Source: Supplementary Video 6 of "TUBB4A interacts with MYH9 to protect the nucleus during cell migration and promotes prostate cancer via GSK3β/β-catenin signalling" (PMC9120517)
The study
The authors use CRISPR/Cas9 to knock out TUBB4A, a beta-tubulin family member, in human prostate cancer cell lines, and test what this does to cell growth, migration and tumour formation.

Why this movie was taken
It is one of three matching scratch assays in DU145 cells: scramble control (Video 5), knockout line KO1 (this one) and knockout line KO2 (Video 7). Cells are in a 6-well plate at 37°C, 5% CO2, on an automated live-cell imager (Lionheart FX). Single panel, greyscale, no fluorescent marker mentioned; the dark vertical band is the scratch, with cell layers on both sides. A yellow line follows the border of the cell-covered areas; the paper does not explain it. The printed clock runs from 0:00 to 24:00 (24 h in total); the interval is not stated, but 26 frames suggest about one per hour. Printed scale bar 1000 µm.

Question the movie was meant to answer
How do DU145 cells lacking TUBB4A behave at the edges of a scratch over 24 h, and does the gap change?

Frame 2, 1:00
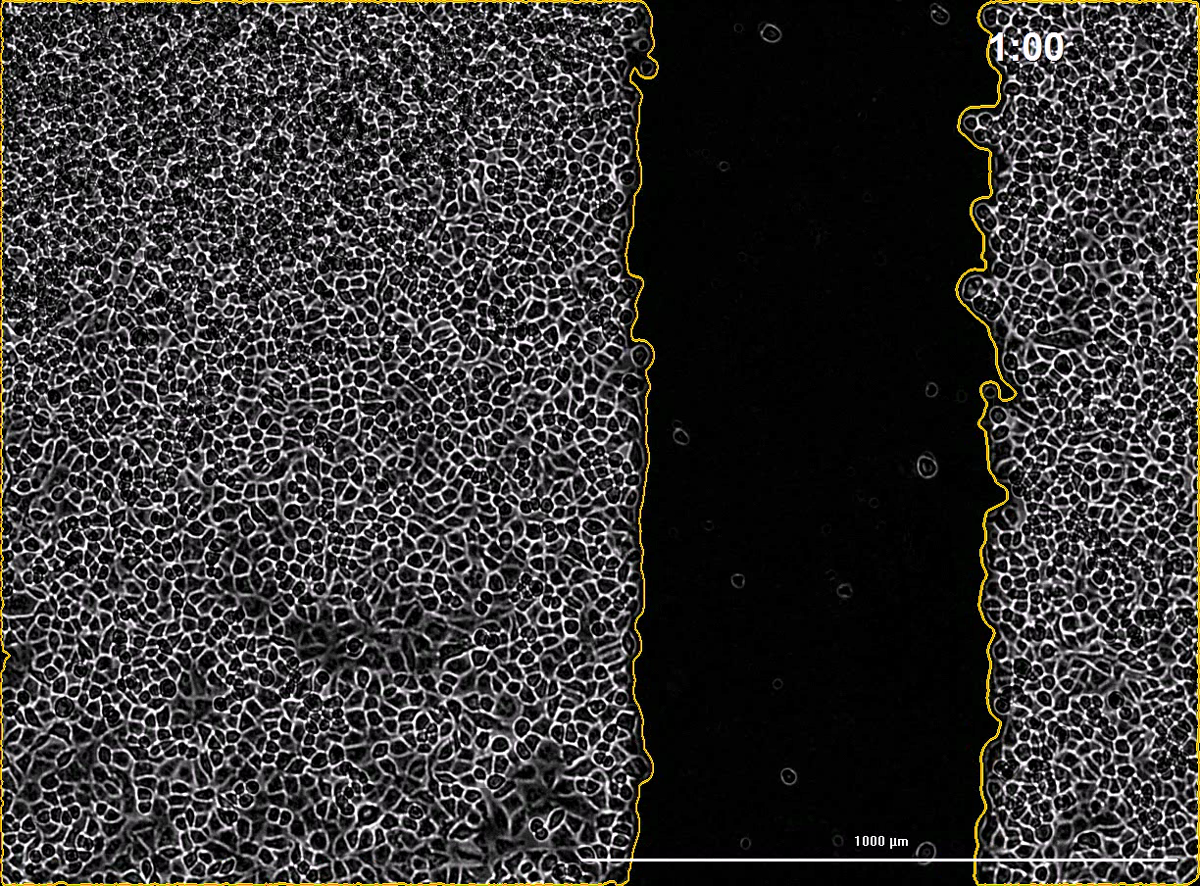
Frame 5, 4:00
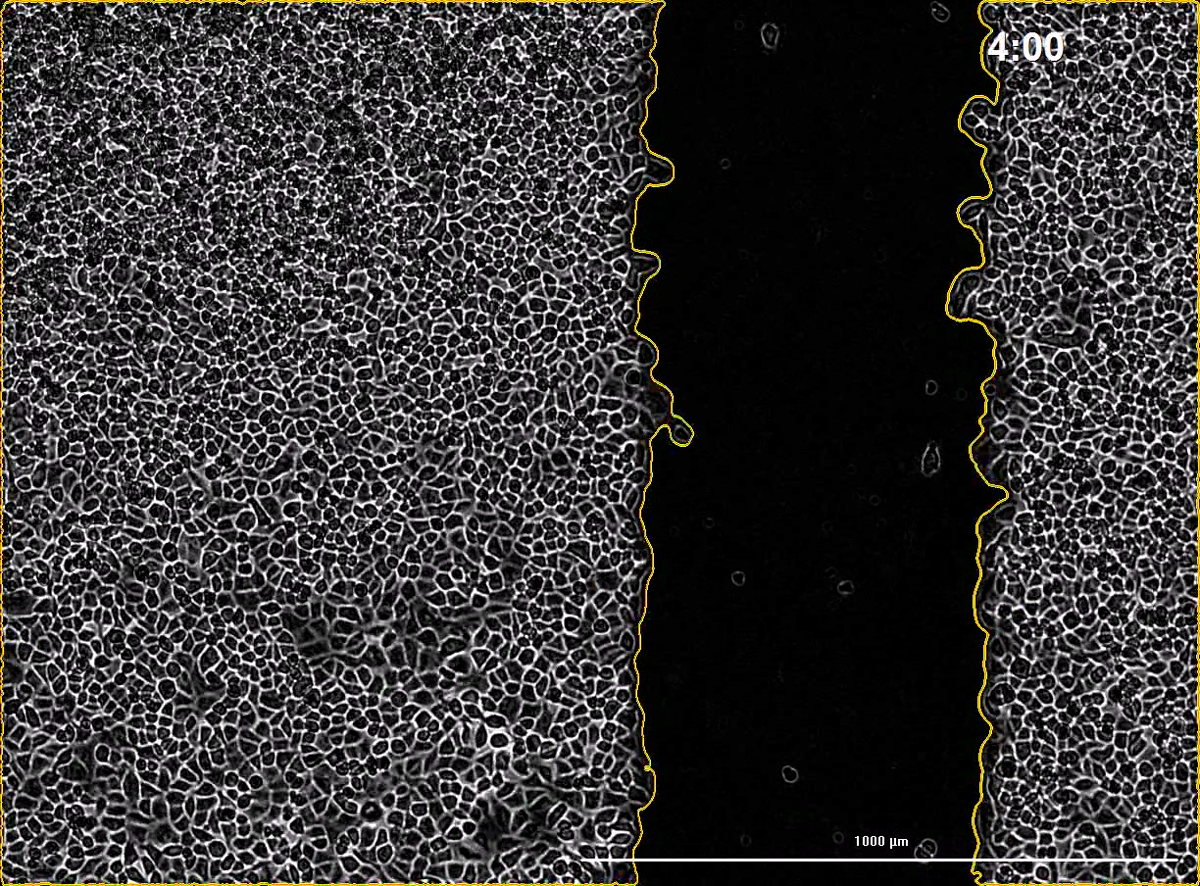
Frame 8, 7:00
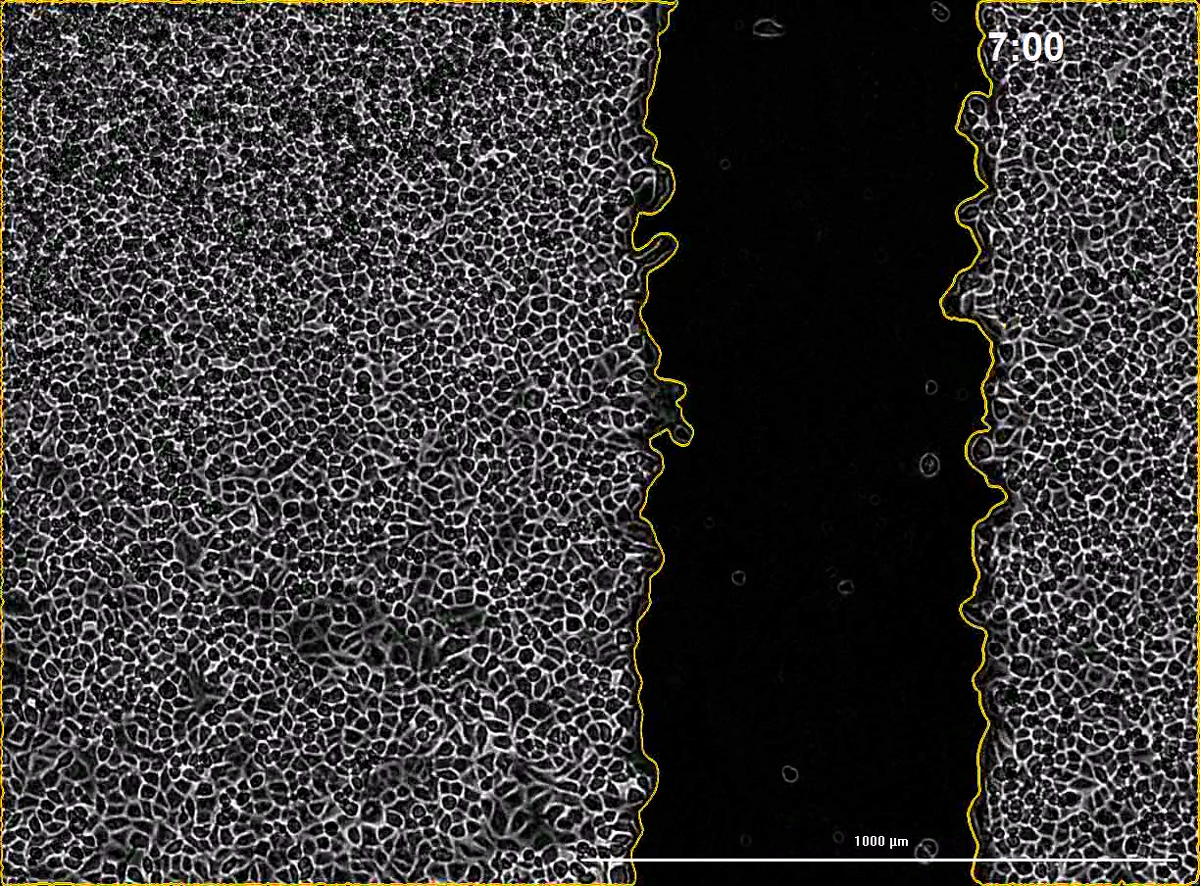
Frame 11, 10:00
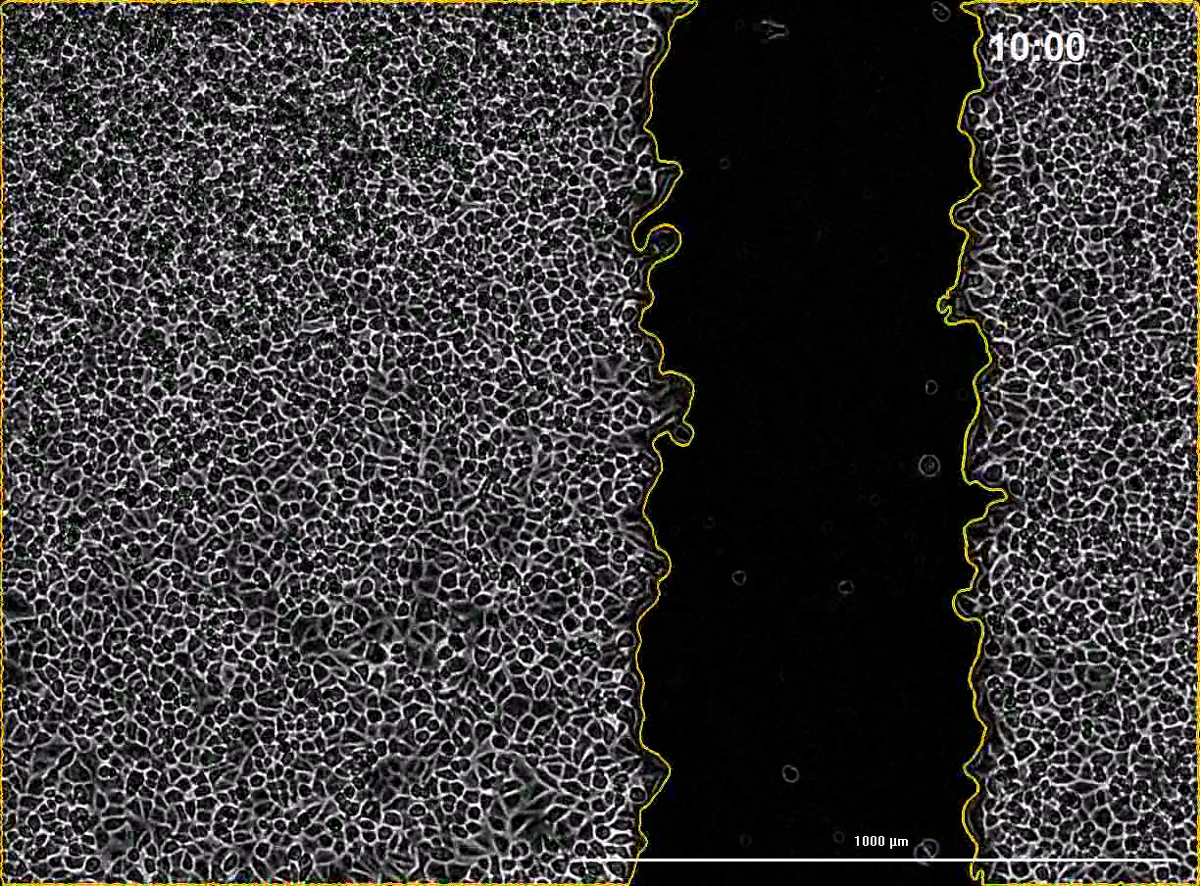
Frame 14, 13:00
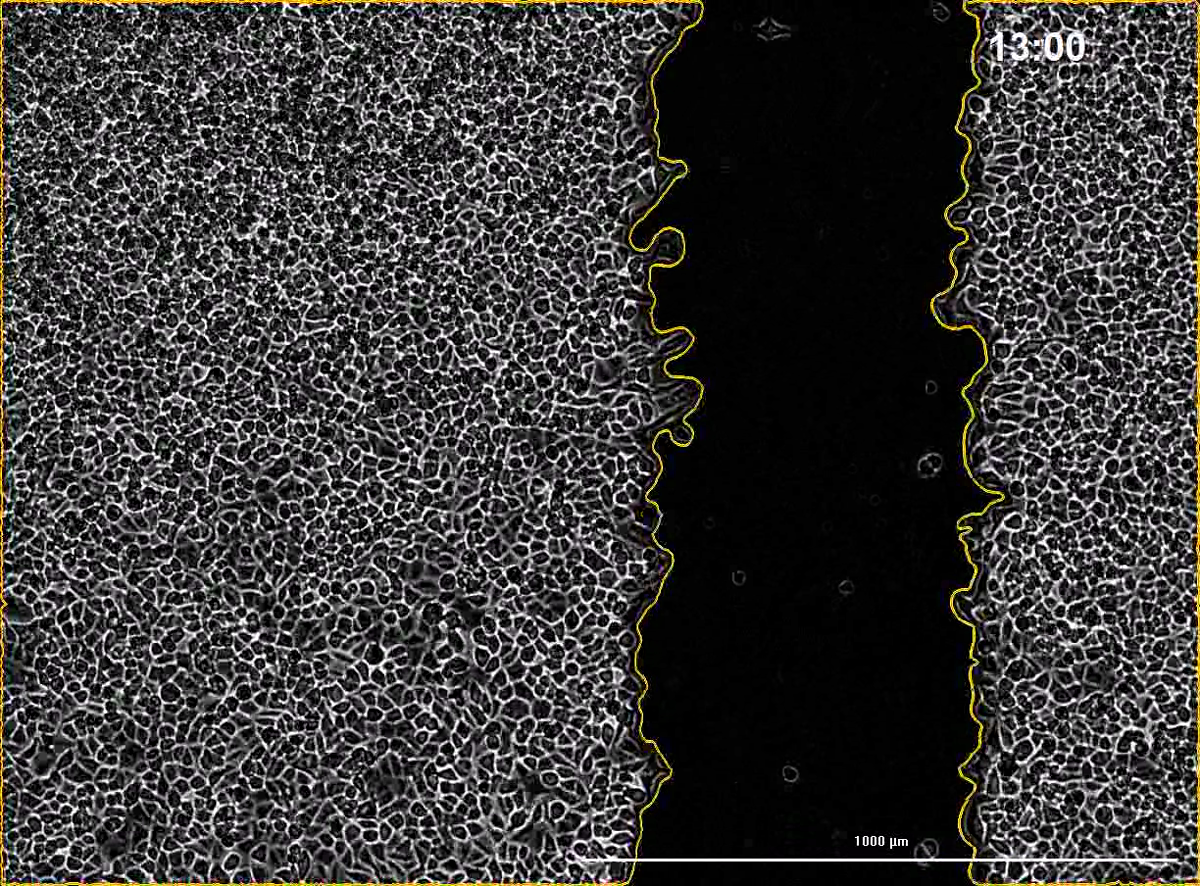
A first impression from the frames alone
The front advances most where the cells behind are densest and least beside the loose region, although the less crowded control sheets close faster. Frames show the margin beside the small, tightly packed cells gaining about 70-80 µm as a broad lobe that then fills with rows of cells, while the margin beside the loose patches gains about 20 µm. Known biology: crowding can either jam an epithelial sheet or push it outward by pressure and division. Inference: without strong leader traction, knockout sheets may expand mainly by pressure from behind, so local density predicts advance within a sheet, whereas control sheets may depend more on traction. That would be a change in the mode of migration as well as in its speed. Local scratch damage, and the single lobe being cut by the field edge, are alternatives.

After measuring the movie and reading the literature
Wound edge advance not clearly set by crowding
In one knockout scratch movie the edge does move farther beside crowded cells than beside loose ones, but this is clear on only one of the six wound edges filmed, and the movies give no good evidence that crowded cells push the sheet forward.

The first reader saw a real difference, but in one front of six. On the larger knockout sheet the edge beside crowded cells moved about four times as far as beside the loose patches: medians 81, 87, 52 and 20 µm from top to bottom over 23 h, with detected densities 2393, 2146, 1940 and 1719 per mm2. The halves differ by 44 µm, bootstrap SD about 8. Neither the stage jump nor missed thin cells makes it. The whole upper half is fast, and its fastest zone is not its densest.

The general rule does not hold. Along this front density and advance both fall from top to bottom, so they correlate whatever the cause. Texture follows advance well (r=0.80), cell count poorly (0.34). With the trend removed, fine bins leave 0.11 and -0.34, although texture in coarse bins keeps 0.69 on eight points. Inside the fast half, count and advance are if anything opposed (-0.51). On the facing front the relation is absent (-0.12). The second knockout leans weakly the same way (0.47, 0.24), but in coarse bins the scramble fronts do so equally (0.42, 0.41). The upper half leads in all six fronts, controls included, clearly in only one, so a positional effect is possible.

Pushing from behind was not measured. Tracking finds little displacement deeper than about 100 µm and more near the rim. There is a small outward excess behind the densest rows (10-17 µm), which would fit mild pushing but is within the scatter seen elsewhere. In the middle third the rim carries spread cells and fingers by 7 h, with rows following. That resembles leader-type advance, but these cells were not counted and pulling was not measured. Loose patches also fill while the crowded zone thins, so growth may first be absorbed internally; these counts are approximate because crowded cells are piled up.

The paper plots only whole-wound closure (Fig. S3D). MDCK work found edge speed largely independent of initial density (PMC7498264), lower velocity in denser sheets (PMC5990758), and leader selection at wound margins (PMC6110746). The slower, mostly denser knockout fits a known between-sheet trend, but its loosest zone is as sparse as the control and still slowest, so density alone does not explain it. I judge this a real local difference of unknown cause, most likely ordinary variation, and of low interest.

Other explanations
1) Density supplies cells, or loose patches absorb growth before the edge moves (about 25%). For: bottom zone rose 1719 to 2018/mm2 while the top fell 2393 to 2187; loose holes fill. Against: no clear repeat; rough counts.
2) A shared positional effect (scratch damage, plate or substrate, about 12%). For: the upper half leads in 6 of 6 fronts including scramble. Against: 5 of 6 are within 2 SD, and the facing KO1 front differs by only 4 µm.
3) Knockout-specific pressure-driven migration (about 5%). For: weak positive trend in KO2, small outward excess in the dense rows. Against: control correlations are similar at 92-px bins; spread rim cells are present in the knockout.
4) Stage-jump or segmentation artefact (under 3%): gradient persists with the jump corrected from frame 1 (93, 81, 50, 24 µm).
The between-movie contrast is seen: scramble left zones 1776-1961/mm2 advanced 156-201 µm, KO1 1719-2393/mm2 advanced 20-87 µm. One field each, and the loosest KO1 zone (1719) is as sparse as scramble yet the slowest, so density alone does not explain it.

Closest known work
Nearest: PMC7498264 (opened): MDCK sheets expand at an edge speed largely independent of initial density. Same question between sheets; no scratch or knockout, other cell type.
PMC5990758 (opened): MDCK velocity falls with density; jammed fronts are slow and mainly due to divisions. Same direction as the between-movie contrast, opposite to the within-front gradient.
PMC6110746 (opened): followers select leader cells at a wound margin; density held constant there.
PMC4506581 (opened): PC-3 scratch fronts modelled by motility plus proliferation, uniform initial density.
PMC13404738, PMC13494834 (abstracts only): growth stress closing gaps, confinement pressure setting expansion.
Left as new: only a single within-front density-advance gradient in one TUBB4A knockout field.

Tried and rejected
Stage jump as cause (rejected). Missed thin cells (rejected). Two count scales, texture and loose-area fraction in three depth bands: no consistent relation across fronts. Integer-pixel tracking could hide slow motion; redone sub-pixel with an added-shift control. Detrended and within-half tests. Block bootstrap. Not done: hand counts, counting spread rim cells, division counts. Videos 1-4 not opened: random migration, no scratch front.

